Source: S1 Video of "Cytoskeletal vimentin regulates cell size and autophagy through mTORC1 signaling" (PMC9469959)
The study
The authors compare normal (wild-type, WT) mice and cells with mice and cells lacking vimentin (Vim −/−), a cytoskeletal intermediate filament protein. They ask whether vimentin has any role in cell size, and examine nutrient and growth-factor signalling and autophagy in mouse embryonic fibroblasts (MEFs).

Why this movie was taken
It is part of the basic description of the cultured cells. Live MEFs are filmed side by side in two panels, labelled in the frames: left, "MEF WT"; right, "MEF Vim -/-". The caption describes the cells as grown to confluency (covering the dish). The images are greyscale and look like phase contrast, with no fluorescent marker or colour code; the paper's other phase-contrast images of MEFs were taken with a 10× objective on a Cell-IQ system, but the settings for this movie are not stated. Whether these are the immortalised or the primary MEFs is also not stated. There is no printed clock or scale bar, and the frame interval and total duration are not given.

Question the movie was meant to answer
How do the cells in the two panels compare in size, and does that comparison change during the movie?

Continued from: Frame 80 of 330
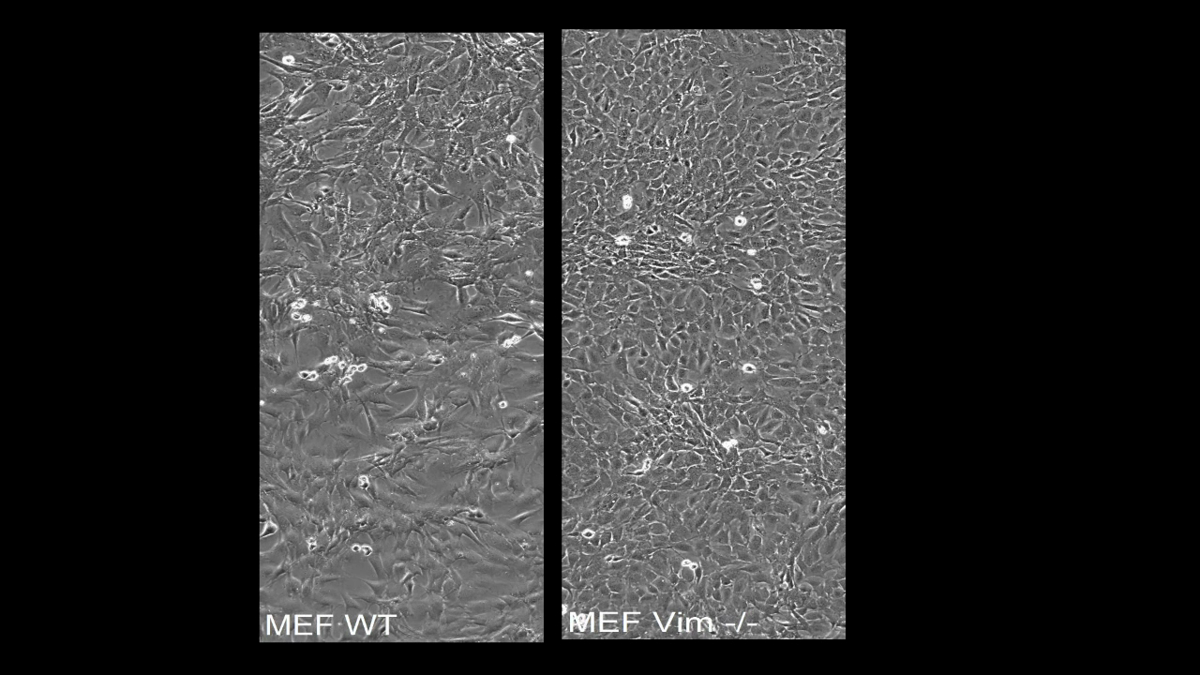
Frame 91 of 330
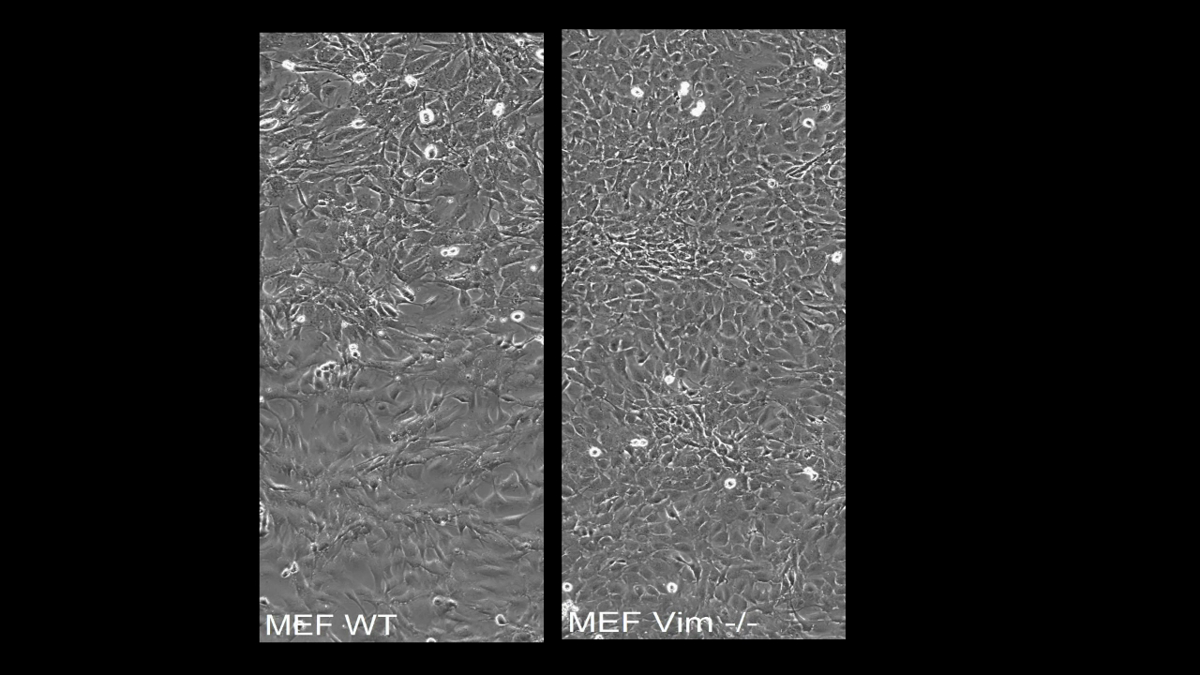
Fibroblasts in both sheets move through mitosis on a similar schedule. A central WT cell and a Vim −/− cell high in the sheet both appear round in the first new image, remain round in the next and become pairs by the last. This coarse sampling suggests no large mitotic delay without vimentin. Several other knockout cells lower in the sheet cleave and flatten back into the mosaic.

The bright lobed WT cluster opens into separate, elongated cells that spread apart, which favours overlapping divisions over blebbing death. The neighbouring row of doublets also flattens into compact, bright-edged daughters that have not yet reached full WT breadth. Mitoses now crowd the upper WT sheet, perhaps from local cycle synchrony or chance.

The small persistent knockout body loses its compact brightness, leaving a faint granular ring nearby; breakdown or detachment of a dead cell is likely, but respreading remains possible. Spread WT cells still cover more area, so continuing division has not closed the footprint gap.

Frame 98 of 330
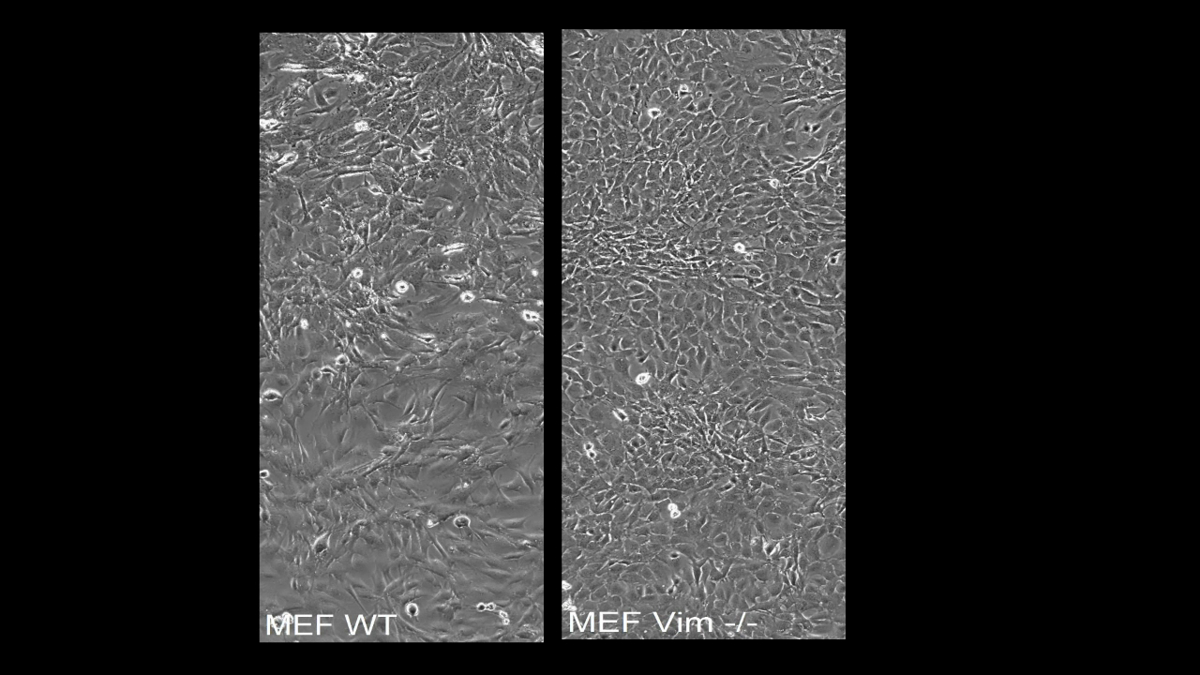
The burst of mitosis in the upper WT sheet is ending as daughters re-adhere. The two large central round cells cleave and then largely flatten, while the doublet below them draws out into slender, parallel daughters, probably guided by aligned neighbours and their own restored adhesions. A tapering WT cell retracts into a round one nearby. Mitosis also picks up in the previously quiet lower WT sheet, so division is not confined to one region.

Vim −/− cells pass through the same steps. Near the upper right, a round cell becomes a pair, then two dark, flattened daughters; lower in the sheet, others cleave or rejoin the polygons. This again argues against a large mitotic delay without vimentin.

A knockout cell rounds up right beside the faint granular ring, while the ring itself stays visible as a separate, unchanging body. The new round cell is therefore a neighbour entering mitosis, and the ring is still best read as the remains of a dead cell.

New WT daughters are narrow and crowd the upper sheet, so footprints there are smaller for now, but established WT cells still cover more area than knockout polygons.

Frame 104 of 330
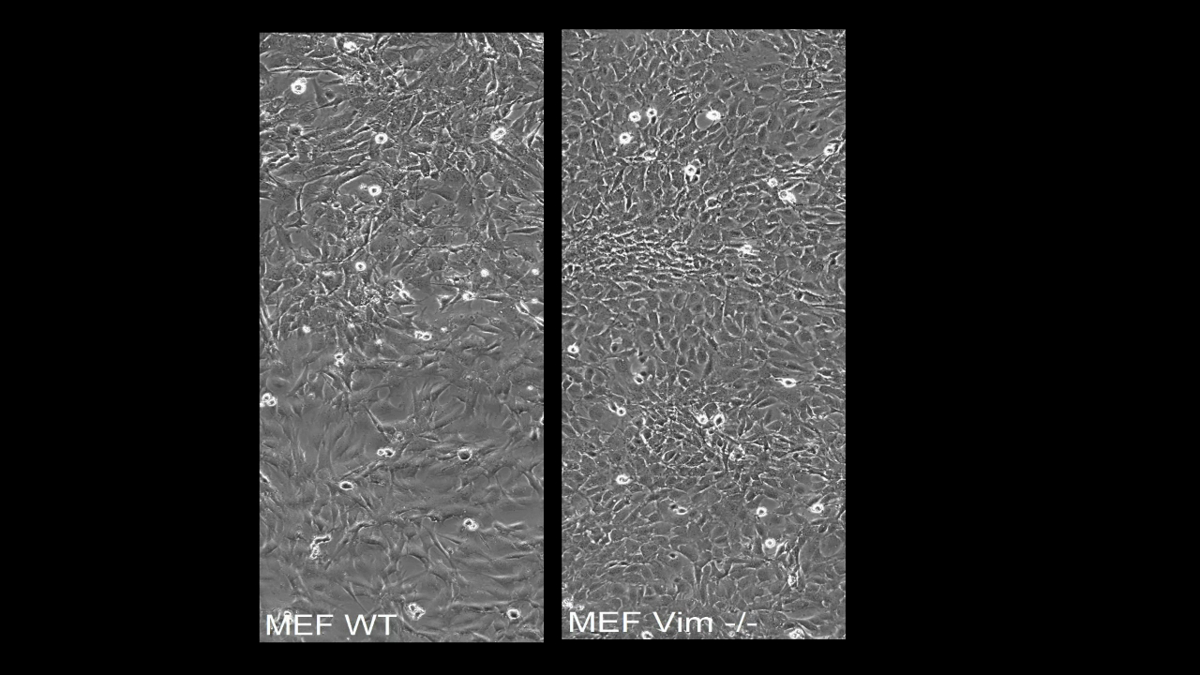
Vim −/− cells are entering mitosis in greater numbers, with new round cells appearing high in the sheet and across its lower half, so that bright rounded bodies roughly double from one image to the next. The WT shows no matching lull: its rounded cells stay about as numerous as they were. The knockout surge is therefore more likely a local coincidence of cycle timing than an exchange between the populations or a genotype effect. Knockout cells still complete the process: the pair low in the sheet flattens, and a mid-height round cell elongates and then rejoins the mosaic.

In the WT, two round central cells cleave, and their daughters are already respreading by the end; the right-hand ones extend thin processes as they re-adhere. A cell just below them rounds and then becomes a pair. Near the bottom left, the tapering cell rounds and then becomes an irregular, lobed body, either separating daughters or blebbing. One small WT cell left of centre stays round throughout, so it may be delayed or dying.

Spread WT cells still cover more area than the knockout polygons, with no visible narrowing of that gap.

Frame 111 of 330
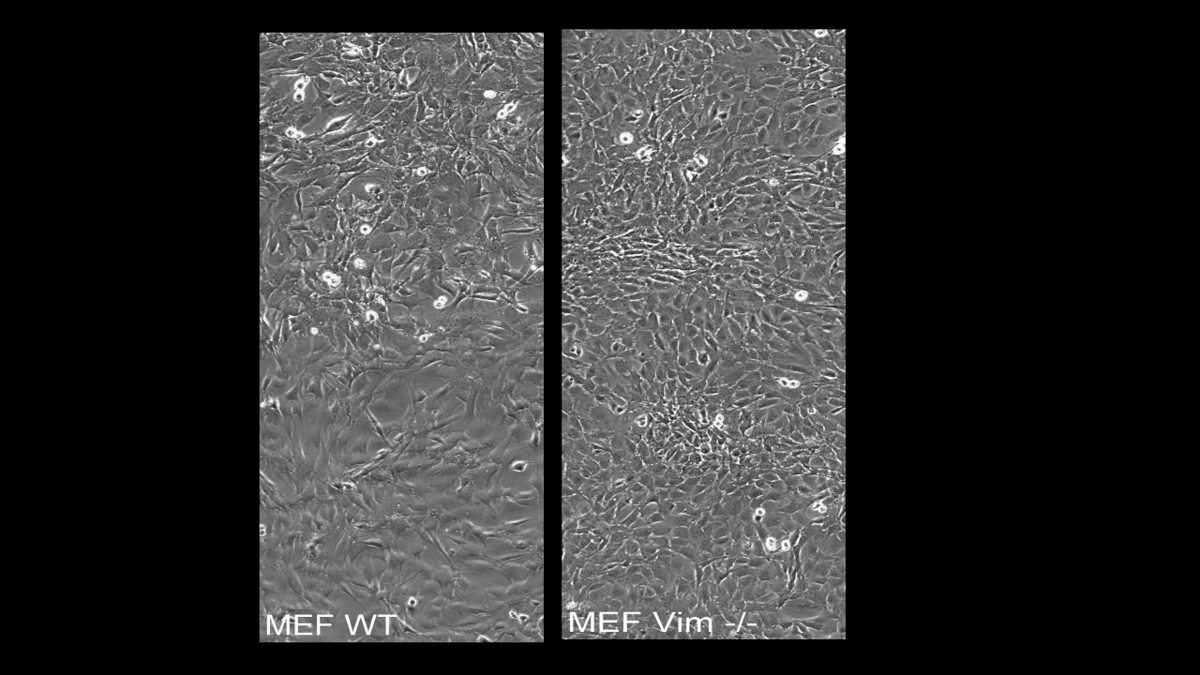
Vim −/− cells are now completing the wave of mitoses they were entering. High in the sheet, one round cell becomes a pair and then darkens and flattens into the mosaic. Lower down, one cell cleaves and its daughters move apart while a neighbour pairs later. One upper round cell does not visibly progress, so it may be slow.

WT daughters are respreading across the lower sheet, leaving few bright cells there, while new mitoses appear higher up. The lobed WT body at lower left gives way to flattened cells, favouring daughter separation over blebbing death. A small round body left of centre persists, more consistent with a dead or stalled cell.

One WT cell rounds unusually large and then becomes a lobed cluster, probably dividing; polyploidy is one possible explanation. Its size cautions against my suggestion that mitotic cells are similar in the two genotypes, because WT mitotic size varies. Spread WT cells still cover more area than knockout polygons.

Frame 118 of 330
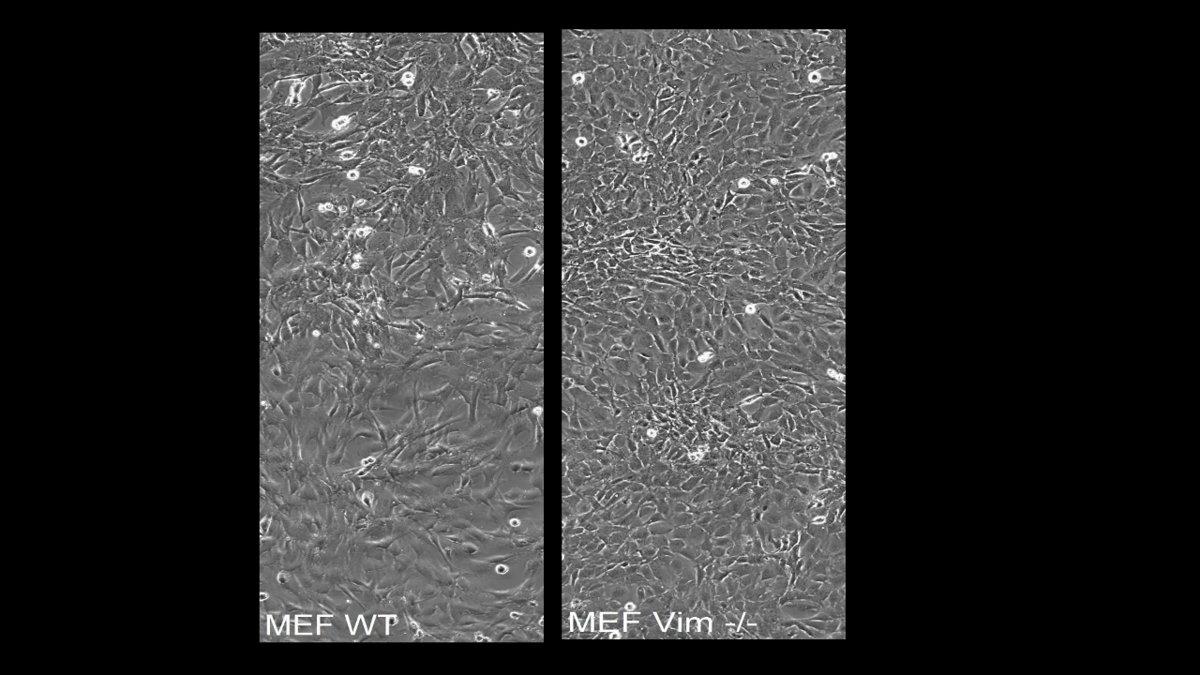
Both sheets keep moving cells through mitosis, and several open questions settle. The unusually large lobed WT cell gives way to dark, flattening cells and then merges into the sheet, so it was dividing, although phase contrast cannot show whether it was polyploid. In the upper WT sheet, a bright spindle-shaped cell retracts into a large sphere and then starts to cleave, while an older doublet's daughters elongate side by side. Mitosis also returns to the quiet lower WT sheet, where one cell pairs and flattens and others round up.

In the Vim −/− sheet, the upper round cell I suspected of being slow becomes part of a bright cluster that then flattens, probably having divided. Another at mid-height pairs and disappears into the mosaic, and new cells round up above it. Small bright bodies persist unchanged in both sheets, suggesting occasional dead or stalled cells in each genotype.

Respread WT cells still cover more area than the knockout polygons.

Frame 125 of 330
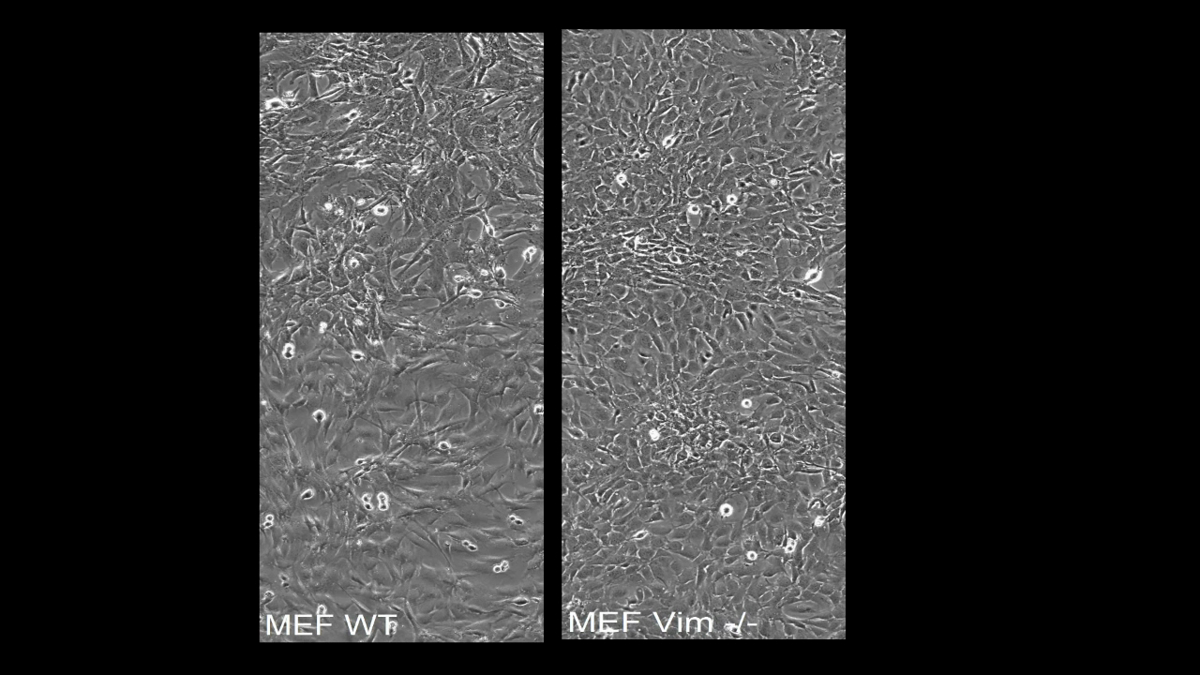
The lower WT sheet, quiet earlier, now holds many fibroblasts in mitosis. Two neighbouring cells become side-by-side doublets together, and three toward the right, caught round at different moments, all become pairs. Another rounds and cleaves at the left. Higher up, the large sphere splits and its daughters mostly flatten, while a spindle-shaped cell draws in its ends and rounds. The shift in location supports patchy cycle timing, and shows that the broadly spread cells below are still cycling.

Vim −/− cells keep pace: three round cells high in the sheet become pairs, then dark, flattened daughters, and new cells round below. One lower cell stays round across two successive views, consistent with ordinary mitosis at this sampling. It is at least as large as many rounded WT cells, so mitotic size varies in both genotypes. Footprint varies too: near the bottom of the knockout sheet one cell lies as a broad, smooth oval several times the area of the polygons around it, so cells without vimentin can spread widely.

The small bright upper knockout body has not progressed. Such broad knockout cells are rare, and spread WT cells generally still cover more area, with no visible narrowing of the gap.

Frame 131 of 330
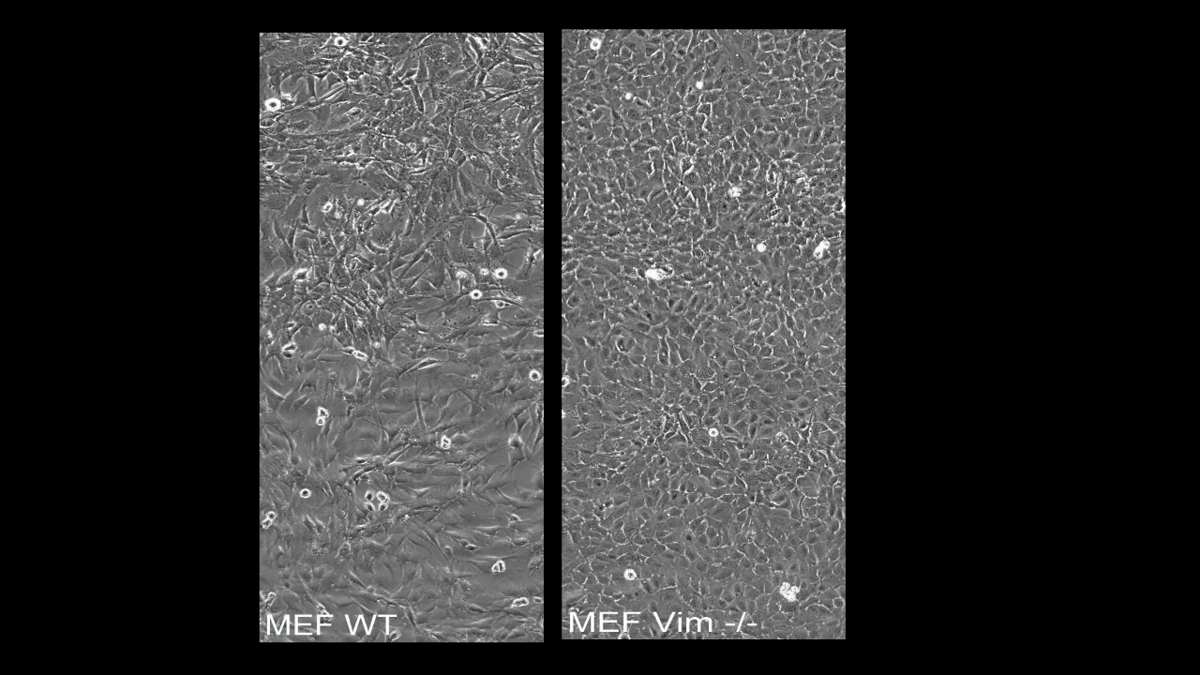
WT fibroblasts carry their latest mitoses through to re-adhesion. The two side-by-side doublets in the lower sheet open into four separating daughters. The round cell above them and another toward the middle each cleave into a pair. Two doublets further right largely flatten, while a spindle-shaped cell in the upper left finishes rounding.

Vim −/− cells first continue normally: the lens-shaped cell near the right side rounds, a cell high in the sheet becomes lobed, and one lower down pairs. Then the entire knockout mosaic is replaced in one step, while WT cells barely move. Fibroblasts could not rearrange that way, so this is a jump in the recording. The bright body at upper mid-height and the bright clump low on the right sit where they sat when the movie opened, and the crowded band of slender cells is missing. The knockout panel has therefore probably jumped back to an early time in the same field.

The knockout cells now shown form a more even cobblestone of small polygons with bright clumps, possibly dead, dividing or piled-up cells. Compared with the last image before the jump, this suggests that culture time crowds and elongates knockout cells in places, but keeps most of them small. The step itself is not evidence of growth or shrinkage.

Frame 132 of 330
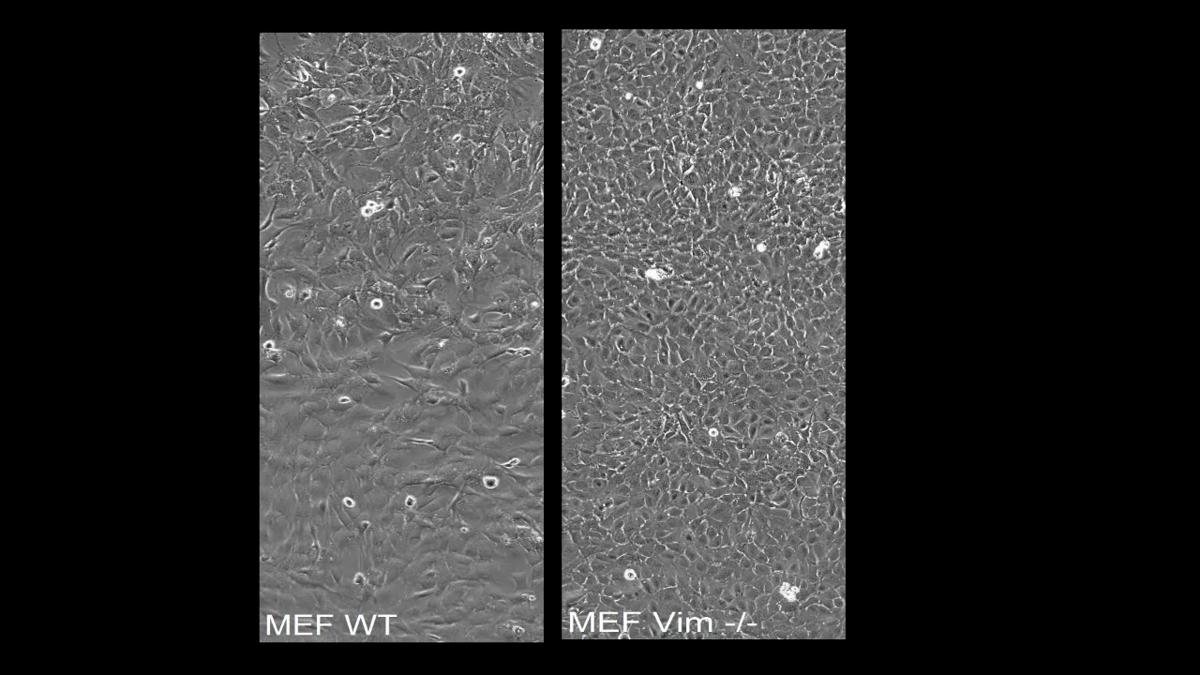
No WT division or spreading can be read across this step, because the whole WT sheet is replaced at once while every Vim −/− cell stays where it was. Fibroblasts crawl and respread gradually, so the WT recording has made the same jump that the knockout panel made one step earlier. Persistent debris and small bright bodies in the lower and right parts of the sheet lie where they lay at the opening, so this too is probably the same WT field at an early time. The mitoses being followed end here unresolved because the recording restarts.

The WT fibroblasts now shown are broad and thin, with fewer long aligned spindles and fewer bright, rounded cells than just before the jump. The crowding and alignment of the upper sheet therefore probably built up during the recording, as daughters were added. Isolated round cells and a bright cluster in the upper sheet suggest that some cells are dividing already, though death is possible until they are followed.

If magnifications match, WT cells at this early time already cover far more dish each than the knockout polygons. The difference recurs in the same pair of fields, so it is not an independent repeat.

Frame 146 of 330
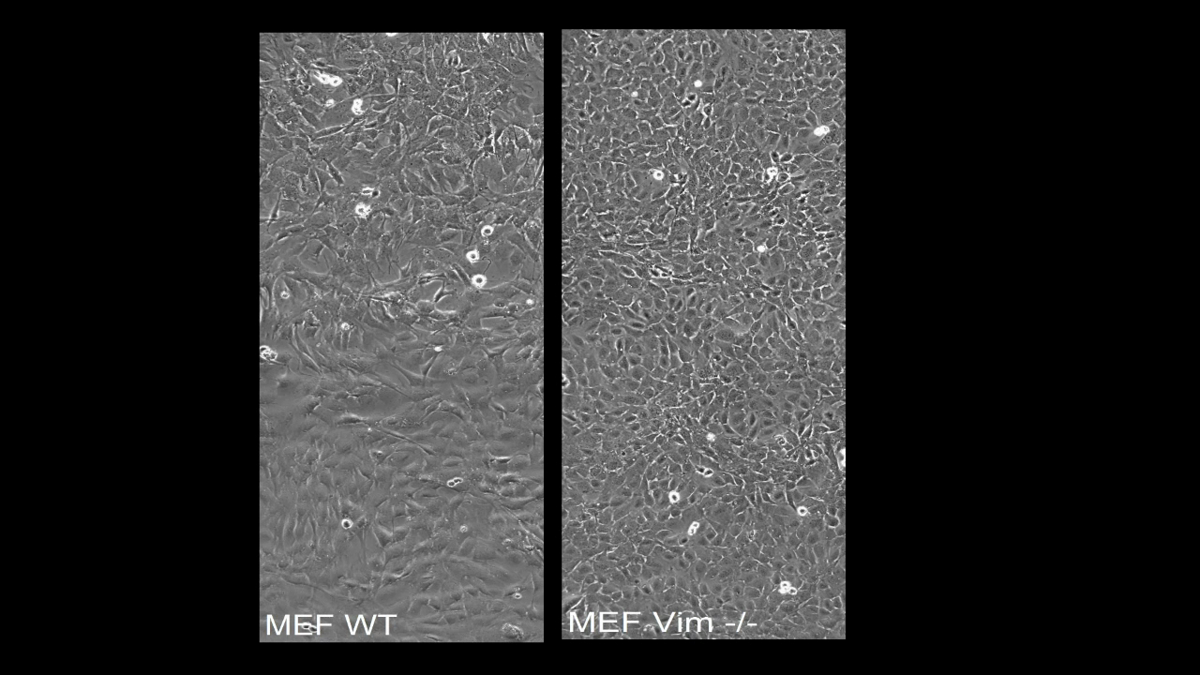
Fibroblasts in both restarted sheets are proliferating, so they were dividing from this early, less crowded stage. In the WT, the isolated round cells near the top and left of centre become pairs or lobed bodies and flatten away. Another rounds above the bright cluster, cleaves and respreads, and three more then round in a row near the right side. The cluster itself only becomes more compact, so it may hold dead or stalled cells.

Vim −/− cells do the same: round cells high and low in the sheet cleave and rejoin the polygons. The large central clump flattens into bright-edged cells, so it was not simply dead material; the lower-right clump and a few small bright bodies do persist. The two panels now advance about one frame apart, only a fraction of the gap between images. The coarse sampling, more than that offset, limits comparison of mitotic timing.

The crowded band of slender knockout cells is only faintly begun here, and most cells are compact polygons. Respread WT cells still cover more area, with no visible change in the gap.

